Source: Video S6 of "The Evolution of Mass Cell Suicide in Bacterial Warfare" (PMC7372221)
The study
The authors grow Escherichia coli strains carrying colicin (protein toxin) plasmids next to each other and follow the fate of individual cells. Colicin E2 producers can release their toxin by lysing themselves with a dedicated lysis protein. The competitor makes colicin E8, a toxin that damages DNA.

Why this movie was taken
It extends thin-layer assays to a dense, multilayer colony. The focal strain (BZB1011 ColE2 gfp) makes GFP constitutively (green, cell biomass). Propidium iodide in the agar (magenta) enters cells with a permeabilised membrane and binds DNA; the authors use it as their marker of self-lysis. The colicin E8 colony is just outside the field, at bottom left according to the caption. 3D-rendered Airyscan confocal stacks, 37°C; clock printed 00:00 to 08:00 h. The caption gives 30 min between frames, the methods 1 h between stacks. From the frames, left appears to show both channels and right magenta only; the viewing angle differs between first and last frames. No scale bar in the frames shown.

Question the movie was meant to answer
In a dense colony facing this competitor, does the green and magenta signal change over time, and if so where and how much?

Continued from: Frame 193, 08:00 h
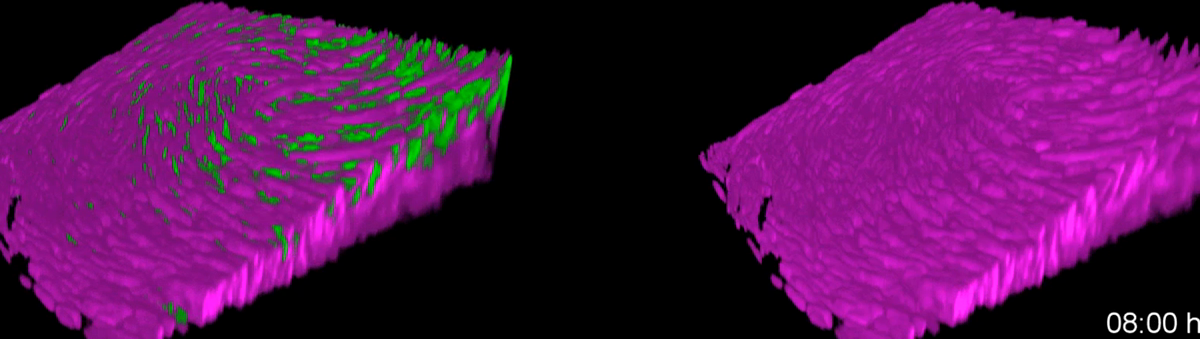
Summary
ColE2 producers normally keep their toxin and lysis genes repressed by LexA. DNA damage triggers SOS, and the lysis protein then permeabilises the cell, releasing colicin E2 and letting propidium iodide in. DNase colicin E8 from the neighbouring colony could supply that damage.

At 00:00 the colony is almost entirely GFP-filled, with about thirty scattered permeabilised cells, probably spontaneous lysis. From 00:30 to 01:30 stained cells rise steeply behind the margin probably facing E8, while GFP biomass stays nearly continuous. At 02:00 staining away from the margin drops abruptly, probably in part through imaging, and then recovers. By 02:30 the surface near the margin is broken up. Between 03:30 and 04:30 the response seems to pause as stained remains fragment, although altered imaging may contribute. A larger wave follows from 05:00. By 05:30 stained files occupy the margin-side surface and many buried cells; by 06:30 they cross the whorl. At 08:00 GFP persists only as slivers and far-corner islands. Accumulating E8, perhaps amplified by released E2, probably drives this.

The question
Yes: both signals change greatly. Propidium iodide goes from about thirty cells at 00:00 to nearly the whole imaged block at 08:00, while GFP falls from near-continuous to a small minority. In the late fixed view, stained cells make up about 4% of the visible block at 04:30, 32% at 05:30, 62% at 06:30, 83% at 07:30 and 87% at 08:00. The change is strongest first near the presumed E8-facing margin (01:30, 02:30), then spreads inward and apparently upward (05:30, 08:00). The amount is only partly answered: these shares describe visible faces, not volume, the earlier view rotates, display scaling is unknown, and bright dye may mask residual GFP. The cause is supported but not proved here. This movie has no E8-free or lysis-deficient control, but in a companion movie plasmid-free cells under E8 supernatant filament and barely stain over four hours. Self-lysis is therefore more likely than direct killing, although that control was a single layer and shorter than this movie.

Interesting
1. Staining rises in two phases with a lull around 03:30–04:30, when the stained share of the visible block falls from about 12% to 4%. Perhaps an early fraction lyses before a delayed majority, whose response needs more E8 or released E2. In the companion single layer facing E8, staining rises in one wave, mostly between about 01:30 and 02:20, and then stays high, so the lull may belong to dense colonies or to imaging. Confidence is low to moderate, since drift or changes between stacks could mimic it. Test: fixed-view raw intensities, single-cell tracking and an SOS reporter.

2. At the far corner, a stained layer lies beneath a GFP cap by 07:30. Buried cells may die first because E8 arrives through the agar, or because their physiology differs. Confidence is moderate for the pattern, low for the cause, since dye also comes from the agar. Test: uniformly killed colonies to measure dye access, and labelled E8.

3. Stained cells form files among intact neighbours (05:30). Related cells may share timing, or released E2 may induce adjacent cells; alignment alone could also create files. Confidence is low. Test: lineage tracking, and lysis-deficient or E2 DNase-dead producers.

